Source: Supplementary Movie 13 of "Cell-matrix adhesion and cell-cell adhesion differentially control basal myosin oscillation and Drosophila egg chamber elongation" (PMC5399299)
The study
The authors image the basal side of follicle cells, the epithelium around the germline cysts, in dissected, live-cultured Drosophila egg chambers. They perturb cell-matrix and cell-cell adhesion, genetically and with light, and examine non-muscle myosin II (MyoII), whose basal signal oscillates in normal cells.

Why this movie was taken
It is the LARIAT-expressing condition, paired with a control movie without LARIAT. LARIAT is an optogenetic tool designed to trap GFP-tagged proteins into multimeric complexes under blue light; here the target is Talin-GFP, a cell-matrix adhesion protein. Pulsed 488 nm light both images GFP and activates LARIAT throughout. Three panels show the same field: left, merge (Talin green, MyoII-mCherry red); middle, Talin alone in grey; right, MyoII alone in grey. One representative cell is featured, with parts of neighbours possibly visible. Confocal, basal focal plane, one frame every 30 s; printed clock from 0' to 29' (minutes). Scale bar 5 µm.

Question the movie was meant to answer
When LARIAT is activated by light, what happens over time to the pattern of Talin-GFP, and to the level, location and dynamics of basal MyoII?

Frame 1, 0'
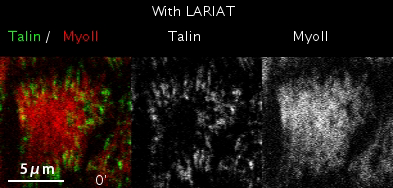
Each follicle cell grips the basement membrane through integrins, and Talin couples those integrins to basal actin bundles on which MyoII pulls. In normal follicle cells at these stages, basal MyoII rises and falls over several minutes. The resulting contractions, directed along the parallel bundles, squeeze the egg chamber around its circumference and help it elongate. Adhesion both anchors this pull and may tune how much myosin is recruited.

LARIAT should test that link. Under blue light, it is designed to cross-link Talin-GFP into multimeric clusters, which could disable Talin or change how it engages integrin and actin. Because imaging itself triggers the tool, this frame is the closest we have to a baseline.

The featured cell still looks anchored and contractile. Talin forms short, parallel streaks concentrated near two opposite ends of the cell, as expected for adhesions where actin bundles terminate, with further patches along one flank and little in the centre. MyoII fills the basal cortex between them, brightest in the middle and toward one end, with faint striations running parallel to the Talin streaks. Neighbouring cells carry less MyoII, consistent with unsynchronised cycles, so this cell is probably in a high-myosin phase, though one frame cannot show oscillation.

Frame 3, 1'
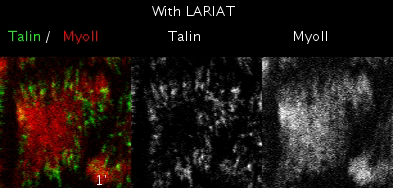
The featured cell is redistributing its basal MyoII and losing some of it, while the Talin adhesions stay put. Over one minute MyoII thins across the middle of the cell and clears from the flank that carries the Talin patches. It stays concentrated against the opposite edge and builds up in a patch at the corner beyond the cleared flank, although that patch could belong to an adjoining cell. A neighbour meanwhile gathers MyoII into a compact, bright spot, so bleaching alone cannot explain the dimming.

Local gain and loss this fast probably reflects myosin filaments assembling where Rho–ROCK activity is high and disassembling where it falls, perhaps with some contractile flow. It fits the falling phase of a normal cycle as well as an early LARIAT effect.

Talin keeps its streaks at both ends, with only small changes in brightness and no obvious new clustering. Any cross-linking so far has not visibly dismantled the adhesions.

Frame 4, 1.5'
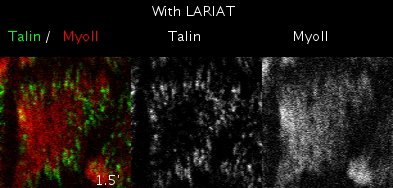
The featured cell keeps losing MyoII from its middle and from the end nearest the corner patch. What remains lies increasingly along the edge opposite the Talin-rich flank. The bright concentration there has narrowed against the cell border, while MyoII rises modestly along the same side toward the far end, in faint striations parallel to the Talin streaks. The corner patch that built up by 1' is already fading, so it was a short-lived accumulation, whichever cell it belongs to.

Loss in one place alongside gain in another within 30 s suggests that filaments are turning over locally, or shifting along actin bundles, rather than simply bleaching. The neighbour's compact MyoII spot persists, which also argues against a field-wide loss of signal.

Talin streaks still mark both ends and the flank, with only flicker-level changes, so there is no visible clustering yet. The MyoII decline could still be an ordinary falling phase; a later recovery, or its absence, would help separate that from an effect of LARIAT.

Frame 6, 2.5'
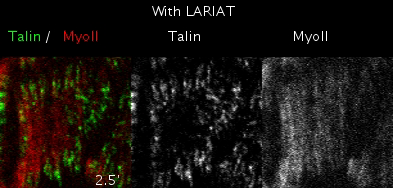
The featured cell's basal MyoII continues to fall, and what remains resolves into separate lines along the actin bundle axis. The bright concentration on the edge opposite the Talin-rich flank fades steadily between 1.5' and 2.5'. The middle thins into parallel striations, while MyoII gains by about a third at the far end of that edge, leaving a band that runs lengthwise. Probably the diffuse or densely packed myosin is leaving the cortex first, exposing filaments still bound to individual bundles.

The neighbour's compact spot, which had persisted until 1.5', also dims and shrinks, so it no longer argues against a field-wide loss. The far-end gain, however, cannot come from bleaching.

Talin streaks remain at both ends and along the flank. The two end rows move apart very slightly, as expected if the cell lengthens again when MyoII leaves. The adhesions have not visibly been lost or clustered as MyoII declines. A normal falling phase and an early LARIAT effect on Talin function both remain possible.

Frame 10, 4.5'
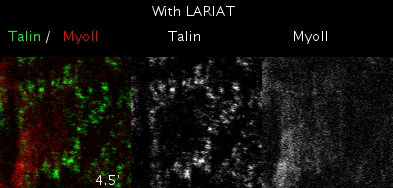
The featured cell has now lost most of its basal MyoII and relaxed, and the last pool is confined to the far end of the edge opposite the Talin-rich flank. Its striations fade across the middle, with only faint lines left by 4.5'. The Talin rows at the two ends now lie about 7.0 µm apart, against 6.6 µm at the start, so the cell has lengthened a little along its bundles as the pull declined. In the last pool, MyoII gathers into small bright foci at 3.5' and 4', then disperses. Some local assembly therefore probably continues while the cortex as a whole sheds myosin. The neighbour's compact spot is gone by 3.5', so that accumulation was also transient.

Talin still outlines the ends and flank, so MyoII is falling without wholesale loss of adhesions. At 4.5' many streaks look shorter, rounder and crisper than at 4'. MyoII dims across every cell by about a quarter in the same 30 s, so a small focus change explains this better than LARIAT clustering. The main MyoII fall came earlier and more gradually, and an ordinary falling phase remains possible.

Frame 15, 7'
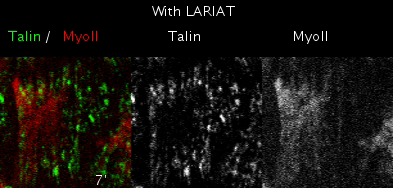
The featured cell is reloading its basal cortex with MyoII, at the end opposite the pool that had remained at 4.5'. That old pool brightens briefly at 5', then fades. From 5.5', MyoII builds at the other corner of the same edge, and by 7' it spreads across much of that half of the cell. A neighbour beyond the Talin-rich flank begins its own accumulation around 6'. The earlier fall was therefore reversible, more like the down phase of a cycle than a lasting LARIAT-induced loss or bleaching.

Starting at a corner fits what is known of normal cells: Rho1 stays steadily active at the basal junctions, and ROCK spreads inward from there about a minute ahead of MyoII (PMC5865161). ROCK has probably risen at this junctional corner, though nothing here reports it.

The cell is still long, with its Talin rows about 6.9 µm apart, so the new myosin has barely begun to shorten it. Several Talin streaks look elongated again by 5' to 7'. A few compact Talin spots on the flank and beyond the opposite edge brighten and persist from about 6'. They could be early LARIAT clusters or ordinary adhesion growth. Talin still marks both ends, where it could anchor the renewed pull.

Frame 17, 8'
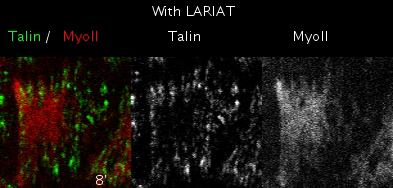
The featured cell is entering a high-myosin phase, as MyoII extends from the recently reloaded half into the middle of the basal cortex. At 7' the signal was patchy and strongest near the corner. By 8' it forms a dense, fairly even field that stops short of the Talin-rich flank, while the corner stays bright. Filling outward from the reloaded end probably reflects ROCK spreading inward and filaments assembling behind it, though flow along the bundles could add to it. The pull is also starting to show: the Talin rows at the two ends come closer, from about 6.9 to 6.5 µm. Eight minutes of pulsed light has therefore prevented neither basal MyoII recruitment nor contraction here.

The neighbour beyond the flank reorganises its MyoII from a compact wedge into an oblique, striated band. Talin there appears as streaks along the same slanted axis, clearer than at 7', consistent with adhesions aligning or elongating under tension from the bundles.

The compact Talin spots give no clear sign of progressive clustering: one beyond the flank dims and changes shape while another brightens. End streaks persist, so the adhesions still look largely intact.

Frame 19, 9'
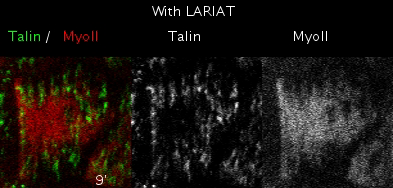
The featured cell is now contracting as its myosin recruitment spreads across the Talin-rich flank to the dark, oblique gap that separates it from the striated neighbour. At 8.5' MyoII enters the flank as a faint, patchy signal with dark holes. By 9' these have partly filled and the field is nearly continuous, while the original corner dims. Over the same minute the Talin rows at the two ends draw together by nearly 1 µm, to about 5.6 µm. The basal myosin is therefore producing real shortening along the bundles, and the adhesions move with it.

The spread of MyoII runs mainly across the bundle axis, so flow along bundles explains it poorly. In normal cells MyoII exchanges with the cytoplasm and hardly diffuses laterally, while ROCK spreads inward from the junctions (PMC5865161). A spreading front of ROCK that assembles myosin on successive bundles is therefore more likely. The earlier notes treated the flank as the cell's border, but this continuity suggests it may lie inside the cell, unless an adjoining cell has joined in.

The neighbour loses MyoII from the upper part of its oblique band and keeps a broader patch lower down. Talin streaks persist at both ends and along the edges. Nine minutes of light has produced no clear clustering and has not blocked recruitment.

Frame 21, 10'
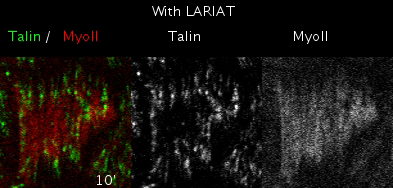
The featured cell passes its second myosin peak at 9.5' and starts to unload, while its contraction reaches its deepest point. At the peak its MyoII is about a quarter below the level at 0', though the first frame need not have been a true peak. The signal then drops by about a fifth within 30 s. The Talin rows draw in further, to about 5.2 µm at 10', roughly half a minute after the MyoII peak. A short lag is expected if myosin pulls first and the basal area shrinks afterwards, as in normal cells (PMC5865161).

The starting corner and the end around it fade most, while the remainder resolves into striations along the bundles and lies more toward the opposite end. Filaments are probably disassembling first where they assembled first, although sliding along bundles could contribute. The oblique neighbour's patch also disappears by 10'.

MyoII does not fall everywhere: it brightens in the wedge beyond the slanted Talin row on the flank. At 9.5' the wedge was continuous with the main field, so this is probably the last part of the same cortex to fill, though an adjoining cell is possible.

Talin still marks the ends and flank. Some spots along the slanted row look compact and bright, but isolated spots also flicker elsewhere, so progressive LARIAT clustering remains unproven. A rise, a contraction and a fall under light suggest that pulsing is not abolished so far.

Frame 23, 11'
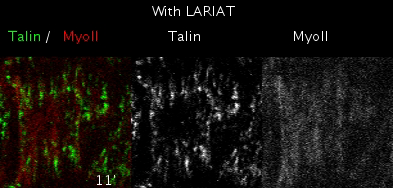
The featured cell continues its second unloading, and the wedge beyond the slanted Talin row now empties with it. The MyoII there loses much of its signal by 10.5' and is nearly gone by 11', so the wedge only lagged the main field briefly, as expected of a region that filled last.

In the main cell, the dense field gives way to separate lines along the bundle axis: one through the middle, one following the Talin row on the flank, and a band along the opposite edge that still holds signal at both ends. The first fall also left striations, so the cortex is probably again shedding loosely held myosin before filaments bound to individual bundles.

Talin streaks persist at both ends and along the flank, without clear new clustering. The end rows separate only slightly, to about 5.4 µm, so the cell has barely begun to lengthen although most of the pull has gone. MyoII is leaving while adhesions remain visible, although visible Talin need not be functional. Whether the cortex reloads again will test whether cycling survives.

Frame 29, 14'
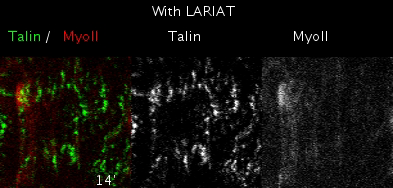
The featured cell is starting a new MyoII accumulation while most of its basal cortex empties, but this time recruitment stays local. From 11.5' MyoII builds at one corner of the edge opposite the slanted Talin row, probably where the last reload began. It becomes compact and bright by 12' and broadens only slightly by 14', while the middle and flank striations fade almost to background. The last reload filled about half the cell within roughly 1.5 min, so the spread is now delayed or weaker. ROCK may be confined to this junctional corner, or fewer bundles may be anchored well enough to hold myosin. Bleaching could add to the general dimming, but not to the local gain.

The cell relaxes only partly. Its Talin rows move from about 5.4 to 5.7 µm apart, well short of the 7 µm of the previous low phase, so it stays shortened even with little myosin.

Talin changes late. At 13.5' and 14' the line along the flank breaks into separate dots, rounded spots appear at the corner and in an arc at the far end, and more of the signal sits in the brightest spots. This fits LARIAT clustering, but MyoII dims across the field as Talin sharpens at 13.5', so a focus change may have contributed. MyoII loss preceded it, so a causal order is unproven.

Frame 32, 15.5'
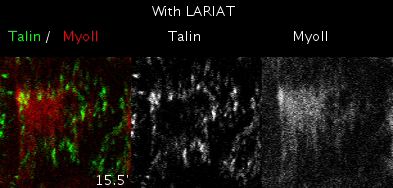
The featured cell is launching a third high-myosin phase, so the accumulation held at one corner at 14' was a delayed start rather than a lasting block on spreading. From 14.5' MyoII appears faintly beside the corner. By 15.5' it has advanced across the bundle axis to near the Talin-rich flank, with a faint patch beyond it, while the corner stays brightest. Recruitment again starts here and crosses bundles, probably because ROCK spreads inward from a favoured junctional site. The field fills mainly the starting half; toward the opposite end only separate striations carry MyoII, perhaps filaments assembling along bundles or being drawn along them. The Talin rows at the ends come together again, from about 5.7 to 5.0 µm, so this phase is also contractile.

The cell reached a similar stage at 8', about seven and a half minutes ago, so cycling persists under pulsed light.

Talin keeps a compact cluster at the corner and its far-end arc. Several streaks remain elongated and the flank dots partly reconnect, yet the signal stays as concentrated in bright spots as at 14' and more so than before 13'. The coarsening is therefore more than a flicker, though still modest.

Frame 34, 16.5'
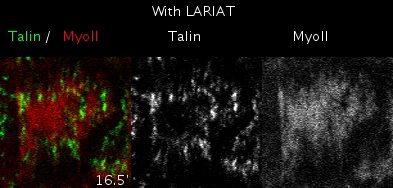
The featured cell's third MyoII recruitment now crosses the Talin-rich flank and reaches the dark oblique gap, much as the second did around 9'. By 16' the faint patch beyond the flank has brightened in place while a darker strip still separates it from the main field, and by 16.5' the two have largely merged. The advance is therefore probably not just material flowing from the corner: new filaments seem to assemble at secondary sites as ROCK spreads or rises there. Meanwhile the starting corner fades and the field extends along the bundles toward the opposite end, so the cycle is already moving on from its origin.

This phase is broad but weaker: at 16.5' the cell's mean MyoII is a sixth below its second peak and nearly 40% below 0'. Bleaching, LARIAT, or both could lower it. The cell nevertheless contracts strongly, with its Talin rows drawing in from about 5.0 to 4.4 µm.

The neighbour across the gap begins gathering MyoII at 16–16.5'.

Talin's compact corner cluster dims and looks more streak-like, which weakens it as a LARIAT aggregate. Streaks still mark both ends and the flank. After more than 16 minutes of pulsed light, the basal cortex can still recruit MyoII broadly and shorten, although subtler effects on adhesion remain possible.

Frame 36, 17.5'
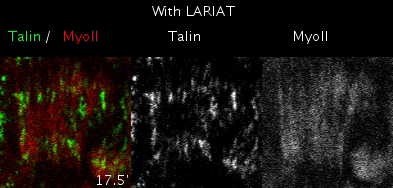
The featured cell is leaving its third high-MyoII phase, and what remains is shifting toward the end opposite the starting corner. By 17' the dense field through the middle has thinned, while MyoII gathers at that far end; by 17.5' a compact patch stands out there and faint lines run the length of the bundles elsewhere. This repeats the second fall, when the starting corner also emptied first. Probably filaments disassemble in the order they assembled as ROCK moves on and myosin phosphatase follows the myosin, although sliding along the bundles would also move the signal this way.

The neighbour across the oblique gap meanwhile builds a bright, rounded MyoII patch beside its own Talin cluster. Its gain makes bleaching or a uniform focus drift a poor explanation for the featured cell's loss. It peaks about a minute after the featured cell, so the two are offset rather than opposed.

The Talin rows at both ends have been drawn closest together, about 4.5 µm apart, and stay there while MyoII falls, several streaks still elongated. Adhesions therefore move with the contracting cortex without being lost, and unloading again proceeds without visible adhesion loss or further clustering.

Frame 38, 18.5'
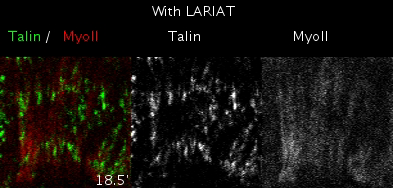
The featured cell is finishing its third unloading, with MyoII now confined largely to the end opposite the starting corner, where the last pool also sat at 4.5'. By 18' the middle and the Talin-rich flank have thinned to faint lines along the bundles, and by 18.5' these dim further. The compact end patch lasts and stretches lengthwise, joining a strip that appears beyond the Talin row at 18'. A similar strip accompanied the end pool in the first fall, so it may be part of the same bundles, or an adjoining cell's bundles in line with them.

The cell starts to lengthen as the pull goes, its Talin rows separating from about 4.5 to 4.9 µm.

The neighbour across the oblique gap loses much of its rounded MyoII patch within the same minute, so that recruitment was brief. Bleaching or slight defocus could deepen the shared dimming, but not produce the new strip.

Talin on the flank breaks into smaller dots, while the end streaks persist and the neighbour's oblique streaks look longer. Talin is still more concentrated in bright spots than in the first 13 minutes, but within this minute it shows no further merging that would clearly indicate LARIAT clustering.

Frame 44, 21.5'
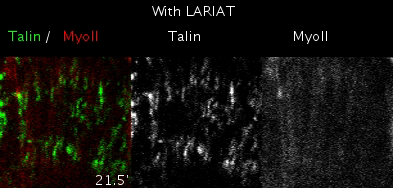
The featured cell has almost emptied its basal cortex of MyoII and is now restarting recruitment at the same corner as before, though only as a small focus. The far-end pool disperses into lengthwise lines by about 20', and the strip beyond the Talin row fades with it, which fits a shared pool better than an independent start in a neighbour. At 20.5' MyoII condenses at the tip of the corner's Talin streaks, and it stays bright at 21'. By 21.5' it shrinks while a diffuse patch appears just beyond, perhaps in an adjoining cell. The second and third high phases also began at this corner, so the junction or adhesions there may favour local ROCK activity, but this focus has not spread.

The cell lengthens slowly, its Talin rows reaching about 5.2 µm apart, still well short of the 7 µm of the first low phase.

Talin still marks the ends and flank. One far-end cluster stays compact from about 20', and a neighbour's spots look rounder by 21.5'. This could be local LARIAT clustering, but many streaks remain elongated.

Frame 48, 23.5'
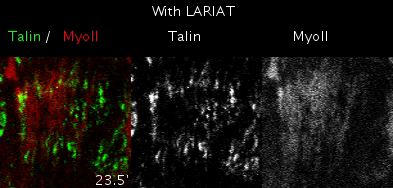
The featured cell is entering a fourth high-MyoII phase, about eight minutes after it reached the same stage of the third, so cycling still persists under pulsed light. The reload does not simply spread from the corner focus: by 22' MyoII gathers among the Talin streaks partway along the same end, while the corner stays modest. Both sites strengthen by 23', with a dark gap between them, and by 23.5' the gap has largely filled and MyoII extends lengthwise in striations, one near the Talin-rich flank. ROCK has probably risen at several sites along this end, with filaments then assembling along the bundles or being drawn along them. The corner is therefore not the only trigger. The cell begins to shorten again, from about 5.7 µm between its Talin rows at 22' to 5.1 µm at 23.5'.

The patch just beyond the corner brightens but stays sharply bounded, which supports its belonging to an adjoining cell. Part of the neighbour across the oblique gap also brightens at 22–23'.

Talin on the flank breaks into dots by 22' and remains dotted through 23.5'. A focus change sharpens the whole field at 22', but the higher concentration of Talin in bright spots then lasts, a more sustained change than earlier flicker. Local LARIAT clustering is possible, but streaks persist at both ends and MyoII recruitment continues.

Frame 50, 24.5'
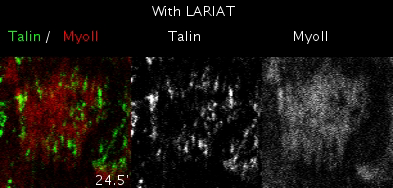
The featured cell is reaching the full extent of its fourth high-MyoII phase, as recruitment spreads from the reloaded end across the Talin-dotted flank. At 24' MyoII appears beyond the flank while a dark pocket still separates it from the main field; by 24.5' that pocket has partly filled and MyoII reaches the oblique gap. The second and third phases filled the same way and stopped at the same gap, so the flank's Talin probably marks adhesions within one cell's cortex rather than its border. Toward the opposite end MyoII remains in separate striations, suggesting that filaments there are still assembling on, or being drawn along, individual bundles.

The patch beyond the corner fades as the featured cell fills, while another forms by the Talin cluster across the oblique gap, so activity stays locally timed.

Flank Talin remains dotted, and some dots look rounder, consistent with modest local clustering. Even so, streaks persist at both ends, and this dotted region still recruits MyoII.

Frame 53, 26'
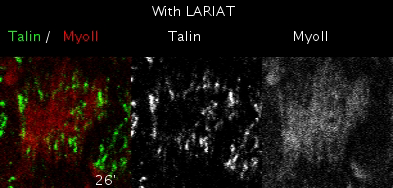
The featured cell has passed the peak of its fourth high-MyoII phase and is beginning to unload, again from the end that filled first, while its contraction deepens. At 25' MyoII still covers most of the basal cortex and fills in further beyond the Talin-dotted flank, reaching about the level of the third peak and some 40% below 0'. By 25.5' it thins beside the starting corner, and by 26' that area is largely empty. MyoII meanwhile concentrates at the opposite end of the same edge, where the first and third falls also left their last pool, and a second remnant persists beyond the flank. ROCK has probably passed across the cortex, with filaments disassembling behind it, though sliding along bundles could feed the end pool. The Talin rows draw in from about 4.9 to 4.4 µm, so the cell keeps shortening just after its myosin peak.

The neighbour across the oblique gap narrows its patch to a slanted streak, having peaked within a minute of the featured cell. The patch beyond the corner condenses instead, so that cell is out of step.

Talin's corner cluster draws out into a streak, and end streaks persist. Flank dots remain without growing, but Talin as a whole is more concentrated in bright spots than in any earlier phase. LARIAT clustering is therefore plausible, yet has stopped neither cycling nor contraction.

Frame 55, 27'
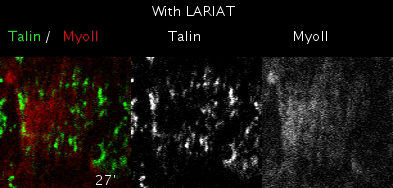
The featured cell is unloading its fourth MyoII phase quickly across the flank, while a band persists along the opposite edge. The remnant beyond the Talin dots thins by 26.5' and is down to a faint lengthwise line by 27'. It filled late yet emptied early, so the order of filling does not by itself set how long MyoII stays. The far-end pool instead extends back along its edge toward the starting end, perhaps through local assembly or sliding along bundles. The cell stays at its shortest, its Talin rows 4.3–4.5 µm apart, so relaxation lags the loss of myosin.

The patch beyond the starting corner stays compact and bright, so bleaching or defocus cannot explain the whole loss. The neighbour across the oblique gap keeps its small slanted patch at 26.5', then largely loses it.

Talin's end streaks persist, but across the gap several elements consolidate into a thicker, curved cluster with rounded spots, while the oblique line becomes gappier. This is better evidence for local LARIAT clustering than dotting alone, though ordinary adhesion remodelling remains possible.

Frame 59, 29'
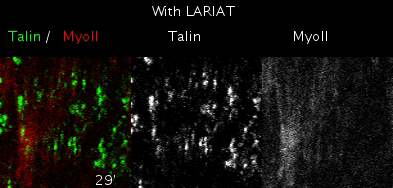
The featured cell ends the movie nearly unloaded from its fourth MyoII phase, with the last pool again at the far end, where the first and third falls also left it. Between 27' and 28.5' the middle thins to lengthwise lines and the band narrows against its edge. At 29' MyoII brightens at the far end and runs past the Talin there, perhaps into an adjoining cell. This late gain probably reflects local assembly or sliding along bundles, and bleaching cannot produce it. The patch beyond the starting corner disperses on its own schedule. The cell has barely re-lengthened, its Talin rows only about 4.5–4.7 µm apart.

The curved Talin cluster across the gap stays thick to 28.5' and splits by 29' into a bright streak and spots. Flank dots gather into a loose, rounded group that persists to the end, while the edge streak shortens.

Over 29 minutes, then, Talin becomes coarser: the brightest twentieth of the area carries about 36% of the signal now, against 27% at the start. Adhesions persist, and MyoII keeps cycling every seven to nine minutes, each time shortening the cell. MyoII peaks drop by about 40% from 0' to the later phases, but the troughs drop too, so bleaching may contribute. Whether LARIAT lowers the amplitude needs comparison across many cells.

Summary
Follicle cells grip the basement membrane through integrins. Talin links these to basal actin bundles, where MyoII assembles, pulls and disassembles in cycles. In normal cells ROCK drives each cycle, spreading inward from junctions where Rho1 is steadily active, and myosin phosphatase follows to end it (PMC5865161). The featured cell starts in a high-MyoII phase (0') with Talin streaks at both ends and along one flank. MyoII drains by 4.5', reloads from one corner by 7' and peaks at 9.5'. After emptying by about 11–14', with one compact focus left, it peaks again at 16.5', empties by about 21.5–22', and peaks a fourth time at 25–25.5'. By 29' it is confined mostly to one edge near the far end. Each of the three reloads contracts the cell along its bundles, about 0.5–1 min after MyoII: the Talin end rows go from 7.0 µm apart (4–5') to 5.2 (10'), 5.7 (14'), 4.4 (16.5'), 5.7 (22') and 4.3 µm (26.5'), so relaxation is incomplete. Falls usually leave lines along the bundles, which suggests that bundle-bound filaments leave last. The neighbour across the oblique gap peaks within about a minute of the featured cell; the patch beyond the starting corner follows another schedule. Talin persists throughout but coarsens, slowly up to 13' and more clearly afterwards, into fewer dim streaks and more bright, separated groups.

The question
Partly. Talin-GFP becomes concentrated into bright spots: the brightest twentieth of the area holds about 27% of the signal up to 13', 30% around 14–21' and 36% by 27–29'. In the paired movie without LARIAT the same share stays at 17–20% over 20', so the direction fits LARIAT clustering, although elongated streaks survive and two of the steps (13.5', 22') coincide with focus changes. MyoII shows four high phases seven to nine minutes apart, close to the control cell (peaks at about 2', 10.5' and 17.5'), so light abolishes neither pulsing nor contraction here. Peak MyoII does fall: by about a quarter at 9.5' and about 40% at 16.5' and 25', against roughly 13% over 16' in the control cell. This fits a gradual reduction of basal MyoII by Talin clustering. It is not proof: the troughs fall as well, the rise from trough to peak changes little, bleaching may differ between recordings, and each condition is one cell.

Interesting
First, MyoII reloads repeatedly from the same end (7', 15.5', 23.5') and crosses the bundle axis, while late pools favour the opposite end of one edge (4.5', 18.5', 29'). A front of ROCK starting at one junction would do this; I am fairly sure of the pattern and unsure of the cause, since nothing here reports ROCK. Imaging ROCK with MyoII in the same LARIAT cells would test it.

Second, the cell shortens in steps, not returning to its early length after the contractions at 10' and 16.5'. Weakened adhesion could let the ends slide inward, or this could be normal remodelling or tissue movement; the control cell lengthens again between pulses. I am sure of the shortening and unsure of the cause. Imaging cell outlines and fixed matrix marks in LARIAT and control cells would separate these.

Third, Talin coarsens without stopping MyoII recruitment, so clustered Talin may stay partly functional, or unclustered or untagged Talin may suffice. I am moderately sure of the coexistence. Traction measurements, Talin FRAP, and vinculin or integrin imaging during light activation could separate these.

